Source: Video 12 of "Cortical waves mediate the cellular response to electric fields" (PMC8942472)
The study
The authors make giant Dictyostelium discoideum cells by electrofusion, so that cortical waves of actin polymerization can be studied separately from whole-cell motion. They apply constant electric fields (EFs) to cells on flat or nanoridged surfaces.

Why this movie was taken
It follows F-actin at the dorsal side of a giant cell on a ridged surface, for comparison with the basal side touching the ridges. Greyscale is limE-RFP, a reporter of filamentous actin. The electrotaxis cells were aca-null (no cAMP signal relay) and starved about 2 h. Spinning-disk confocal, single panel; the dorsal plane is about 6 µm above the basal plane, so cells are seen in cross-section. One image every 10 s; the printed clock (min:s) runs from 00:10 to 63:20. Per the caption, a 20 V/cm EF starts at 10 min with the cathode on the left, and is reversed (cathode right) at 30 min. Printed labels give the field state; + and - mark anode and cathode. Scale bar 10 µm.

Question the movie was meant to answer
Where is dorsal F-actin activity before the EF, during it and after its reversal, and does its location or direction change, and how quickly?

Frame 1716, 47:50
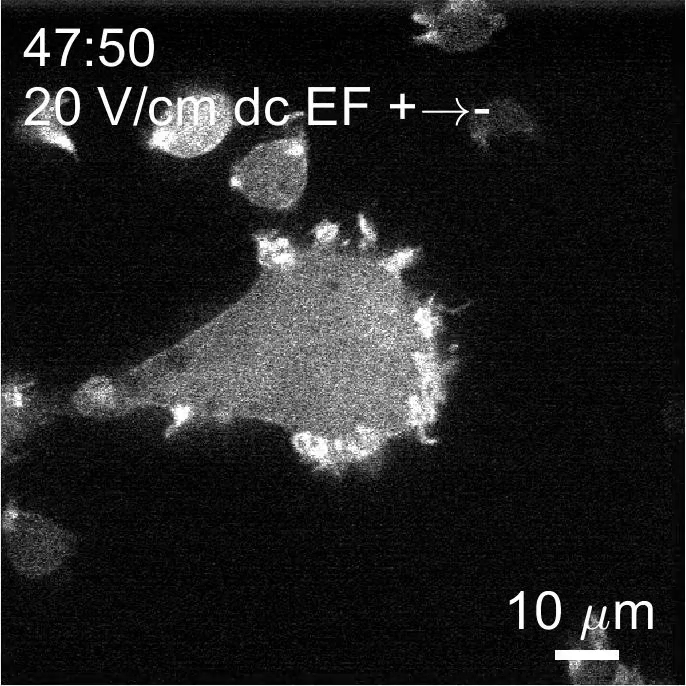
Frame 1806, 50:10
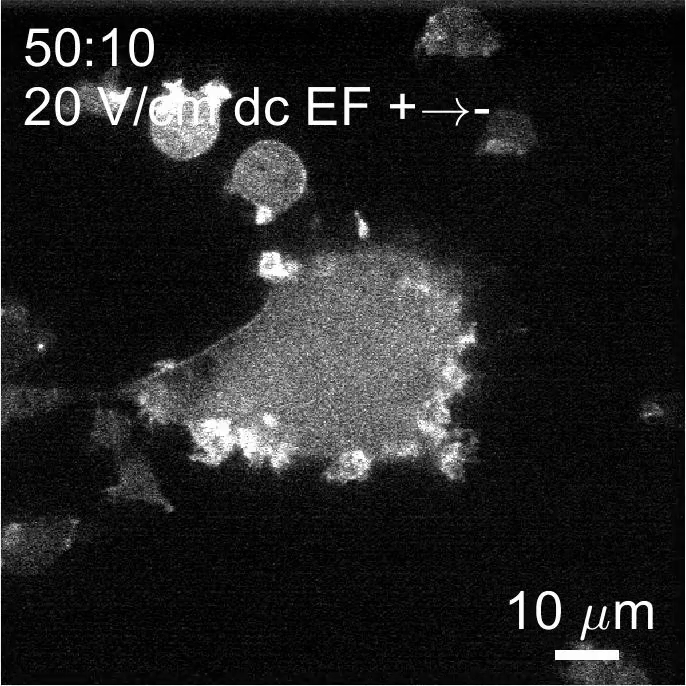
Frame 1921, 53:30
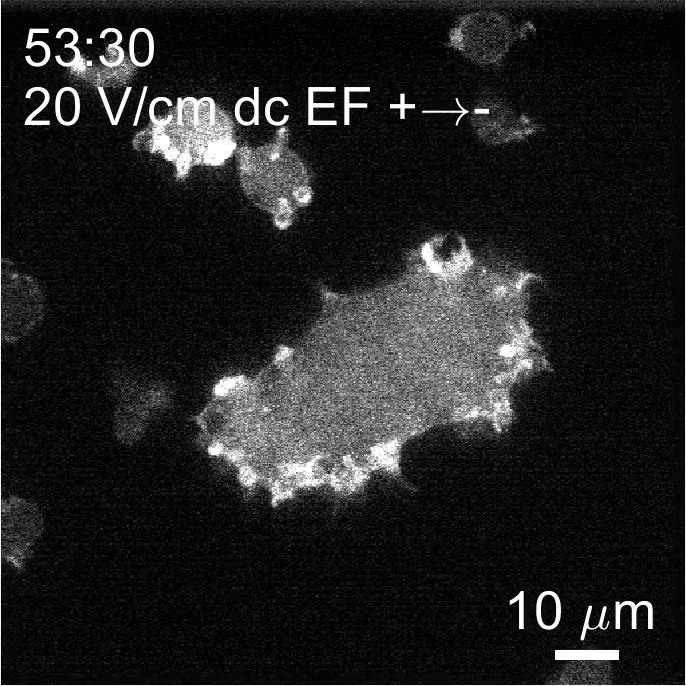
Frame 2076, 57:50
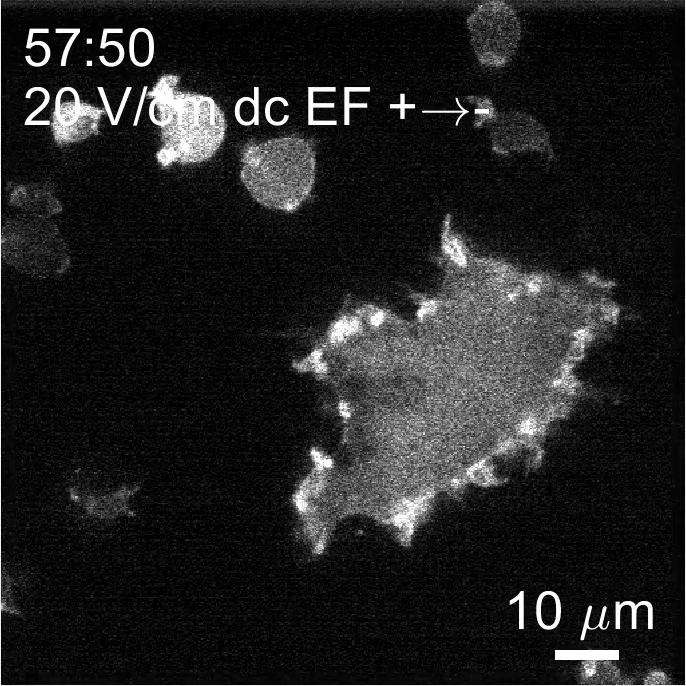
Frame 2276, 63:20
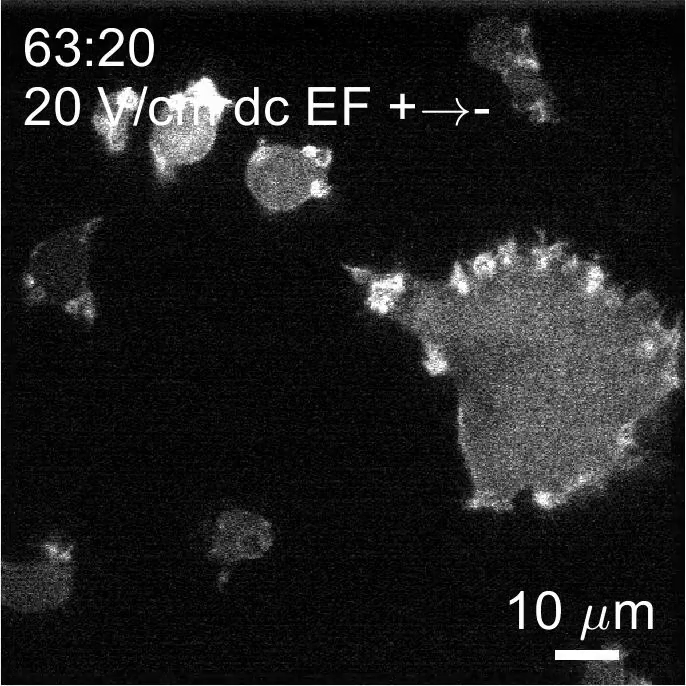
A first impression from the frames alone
Directed migration continues after dorsal actin bursts lose their front bias. Seen: from about 50:10 limE-RFP patches return to the flanks and rear, and by 53:30 front and rear halves are about equal, yet the cell keeps moving toward the cathode until 63:20. The companion basal movie, as recorded in the notes, also shows F-actin spreading rearward. Established: cathode-directed migration is usually linked to front-biased actin polymerization. Inference: direction may be kept by rear contraction, adhesion asymmetry, wave travel direction or burst productivity rather than by burst location, or the early bias may be a turning phase and this a steady state.

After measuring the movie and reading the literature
One cell keeps heading after actin bursts even out
About 20 minutes after the electric field was reversed, one giant amoeba stopped concentrating its bright upper-surface actin bursts at the front, yet it kept crawling toward the negative electrode for at least 11 more minutes.

First, what could not be tested: there is no field-off period after 50 min, no myosin, adhesion or traction signal, and only one height of the dorsal surface. Cause is therefore open. The pattern is clear in 1 of 3 independent giant cells.

A migrating amoeba normally concentrates new actin at its front. Turned by a reversed electric field at 30 min, this giant Dictyostelium cell has a textbook front at 42-48 min: 84% of bright dorsal burst area lies in the cathode-side half. As the long tail is pulled in at about 48-50 min, that share falls to 0.45 (50-57 min) and 0.41 (57-63 min). Because the front half then holds only 0.42-0.47 of the rim, this means roughly even bursts, not a proven rear bias; the front/rear rim intensity ratio agrees at 1.00-1.07. Yet from 50 to 61 min the cell travels 24 um toward the cathode, while a neighbour moves about 1 um. The same measurement found 88% on the cathode side in the first field direction.

Not everything agrees. Newly started bursts still favour the front (43 to 30, then 34 to 28), as does area x time of bursts tracked from start to end (70.9 to 50.6, then 46.2 to 26.4). A weak front bias may therefore persist.

How is direction kept? Cathode-facing margin without a bright burst still advances 1.3-1.4 um/min and the rear retracts at 1.2-1.9. I infer that bright bursts are largely superimposed on an already polarised margin. The effect of a burst on its own edge depends on how velocity is measured, and bursts at the front do not clearly flow to the cathode.

The basal plane of the same cell agrees (0.74 to 0.27-0.40) but is not independent. A second cell, dorsal on a flat surface, loses part of its bias (0.95 to 0.48-0.76). A third, basal on ridges, keeps about 0.70, but its movie ends 19 min after reversal.

The paper says dorsal waves sit at cell fronts and move to the new front. Its dorsal plot gives direction and stops at 20 min after reversal, where this phase begins; its location plot is basal and stops at 12 min. Migration started from the rear and migration with abnormal rear actin are known. This is a modest new case: a caution, from one cell, against equating dorsal burst location with steering.

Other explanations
1. A weak remaining front bias in new bursts still drives motion. For: counts 43/30 and 34/28, area x time 70.9/50.6 and 46.2/26.4; video 6 keeps about 0.70. Against: even rim intensity and area share. About 0.4; it can coexist with the best reading.
2. Rear contraction or adhesion asymmetry keeps direction. For: rear retracts 1.2-1.9 um/min. Against: the front advances too. Cannot be tested here; about 0.3 as a contributor.
3. Travel direction of bursts keeps direction. Against: right-half flow -0.13, 0.05, 0.73 um/min; left-half patches move 0.9-2.2 um/min rightward, possibly carried by the retracting rear. For: the last window has 59% rightward flow in the front half. About 0.1.
4. Focus, bleaching or threshold artefact. For: basal cytoplasm falls 156 to 62, dorsal 132 to 100. Against: the drop is present at 1.35-2.0x and in both planes. About 0.1.
5. A passing state in one cell. For: video 11 falls and partly recovers. About 0.5 as to generality; not exclusive of the others.

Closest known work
Nearest, opened: PMC8942472 (source), same cell; reports dorsal waves at the new front after reversal. New: in this cell that location bias is lost about 20 min after reversal while migration continues.
PMC5863766 (opened in passages): Dictyostelium can start migrating by rear retraction (8CPT, myosin II) or by front protrusion (cAMP). Differs: symmetry breaking in single cells with chemical cues.
PMC6926487 (opened in passages): wasA-null cells hold SCAR, active Rac and F-actin structures at the rear, nearly bipolar, and migrate at 5.0 um/min versus 6.9 with wild-type WASP restored. Differs: mutant single cells, no field.
Search listings only: PMC8201722 (PTEN to the rear in electrotaxis), PMC6679393 (speed and directionality separately regulated), PMC9092214, PMC12824319.

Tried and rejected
Stage drift (neighbour moves about 1 um in 10 min). Threshold choice. Repeated frames. Difference in burst life: not resolved, median 10 s in both halves after 50 min. Strong cathode-ward burst flow at the front: not found. The 60 s forward edge velocity was supplemented by a two-sided one; both are reported. A check gave no output and was rerun as 22-23. Burst occupancy by facing before 30 min not used, as the outline sat outside the bursts. Two last searches did not run. Not possible here: myosin, adhesion, traction, field-off test.

